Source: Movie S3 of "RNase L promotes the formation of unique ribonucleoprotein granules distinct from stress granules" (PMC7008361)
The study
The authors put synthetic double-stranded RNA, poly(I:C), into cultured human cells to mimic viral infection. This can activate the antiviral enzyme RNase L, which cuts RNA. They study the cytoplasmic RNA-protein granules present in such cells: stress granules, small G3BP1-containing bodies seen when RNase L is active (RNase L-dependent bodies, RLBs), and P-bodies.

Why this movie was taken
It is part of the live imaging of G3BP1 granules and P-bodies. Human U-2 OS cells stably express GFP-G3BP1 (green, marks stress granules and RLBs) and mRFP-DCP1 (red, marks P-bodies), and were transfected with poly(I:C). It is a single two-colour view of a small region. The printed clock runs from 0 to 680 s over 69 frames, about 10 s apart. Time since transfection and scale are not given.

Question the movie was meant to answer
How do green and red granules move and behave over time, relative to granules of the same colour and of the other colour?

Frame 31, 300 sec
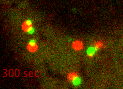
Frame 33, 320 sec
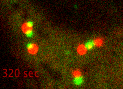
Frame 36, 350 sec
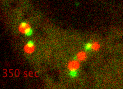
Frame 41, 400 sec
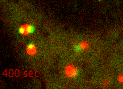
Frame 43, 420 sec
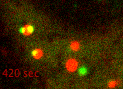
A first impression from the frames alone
Two G3BP1 bodies change their angular separation on one P-body, so they probably slide over its surface and are not fixed to it. A round P-body has no landmark, so the notes could not tell tumbling from surface sliding. With two partners, each is a landmark for the other. In the frames, both G3BP1 bodies protrude from the right side at 300 sec, lie on opposite sides at 400-460 sec, and sit side by side beneath the P-body at 500 sec. In each of these views both protrude past the P-body rim, so both lie near the image plane and the angle between them is roughly real. Rigid rotation preserves that angle, but here it widens and then closes. Inference: the docking interface is laterally fluid, like adhesion of one liquid to another. Unseen release and re-docking between 10 s frames is the main alternative.

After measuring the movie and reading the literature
Two docked granules draw together and merge
On one of four P-bodies followed, two attached G3BP1 granules drew together and merged without visibly letting go, but the example first singled out, and the angle changes by themselves, could be a tumbling cluster seen in flat images.

First, what went against the claim. It needs the true angle between two attached G3BP1 bodies to change without release. Flat images every 10 s cannot settle this, and my best substitute, fitting a constant 3D angle, did not exclude a rigid pair on either P-body here. Relative movement is shown on 1 of 4 two-partner P-bodies, and there by fusion, not by angle.

The upper-left example does appear to open and close: about 82-118 degrees in frames 29-35, 136-178 in 41-47, 56-116 in 52-58. But in the 'opposite' views the bodies lie over the P-body, often 3-5 px from its centre against about 6 at full extension, so they are tilted out of plane. A pair near 90 degrees, tipped, looks opposite. One angle fits almost the whole series with 0.54 px error, as simulated rigid pairs do at 0.5 px noise, though not at 0.3. The 500 s view is unsafe: the P-body had just jumped and both partners were 8 px away. Release and re-docking do occur in this movie: the lower-left body separates to 10 px, with a visible gap, and returns within 20 s.

The central P-body is the better case. From frames 13 to 20 its two partners close from 128 to 60 degrees, each near contact distance in every frame. My first rigid test rejected tumbling, but freeing the bond lengths reduced the misfit to 0.54 px, which 12.5% of simulated rigid pairs reach at 0.5 px noise, and half at a 0.7 px shared error. The outcome is stronger evidence: the outlines join at frame 16 and round up into one body by about frame 28. A rigid pair cannot fuse.

So these two bodies moved relative to each other at the P-body, probably without release. The path between frames and the mechanism are untested. A laterally fluid interface is one possibility; tethers, rolling, or the pull of coalescence are others. In a second movie, neither of two P-bodies with two partners showed a demonstrable change.

The source paper already reports that RLBs docked on one P-body merge, and calls both granules liquid-like. Figures 1 and 6 show fixed docked pairs and FRAP, not this motion. Of the papers opened, the source paper is the nearest; the docking study PMC10978804 showed no sliding in the passages found. What remains new is the approach before one merger: an ordinary extension of a reported event, worth a fast 3D experiment.

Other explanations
(1) Rigid tumbling in projection. For: fits upper-left 29-58 without 51 at 0.54 px and central 10-20 at 0.54 px with free bond lengths; both second-movie pairs fit a constant angle. Against: separate windows prefer different angles, and it cannot produce fusion. About 60% for the upper-left opening, about 10% for the whole central episode.
(2) Release and re-docking between frames. For: seen here; the lower-left body goes 6.1, 7.7, 10.0 (clear gap), 7.5, 5.5 px in frames 48-52, and upper-left frame 51 shows 8 px. Against: central distances stay near contact and change gradually. About 50% for upper-left 490-510 s, about 25% for the central pair.
(3) Lag between colours. For: frame 51; acquisition order unknown; a 0.7 px shared error would hide a real test. Against: mean green offset against P-body velocity gives only a slope of -0.3 frames (upper left, no error estimated), and green-green distance uses one colour. Affects individual frames.
(4) Central bodies overlap in projection and do not fuse. For: area falls about 20%. Against: a single round body persists in frames 24-30. About 10%.

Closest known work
PMC7008361 (opened by passages and two figures) is nearest: same cells; already reports RLBs docked on one P-body merging, and liquid-like granules. Left as new: only the frame-by-frame approach before one such merger. PMC10978804 (passages): P-body/stress-granule docking by homotypic versus heterotypic interactions; no sliding found. PMC10526803 (passages): mRNAs confined at granule boundaries; molecules, not bodies. PMC11234502 (passages): review; nothing on interface movement in those passages. PMC11248227 and PMC7870978 (abstract openings only): UBAP2L in P-body/stress-granule association; multiphase condensate morphology in vitro. No measurement of angular mobility of docked granules found; the search covers titles and abstracts only.

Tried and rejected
Projected angle as real angle: rejected, partners foreshortened in 36-47. Frame 51 as an attached view: rejected. Rigid fits with simulated controls: grid versions, fixed-bond central version, and free-bond, shared-error version; the last weakened the first central result, so I no longer claim that angles alone exclude a rigid pair. With bond lengths fixed, simulated sliding from 95 to 160 deg gave 0.7-1.05 px at 0.3-0.5 px noise, so the test has some power. Bond length as a detachment check: it detects the visible release at frame 50. Search of 443955: first version dominated by the printed clock; the masked version gave two usable tracks. Late upper-left convergence (green area 101 px at frame 60, 65 at 61, 33 at 69) not counted as fusion: the area loss may be focus or overlap. Not possible here: 3D imaging, sub-second sampling, a P-body landmark.

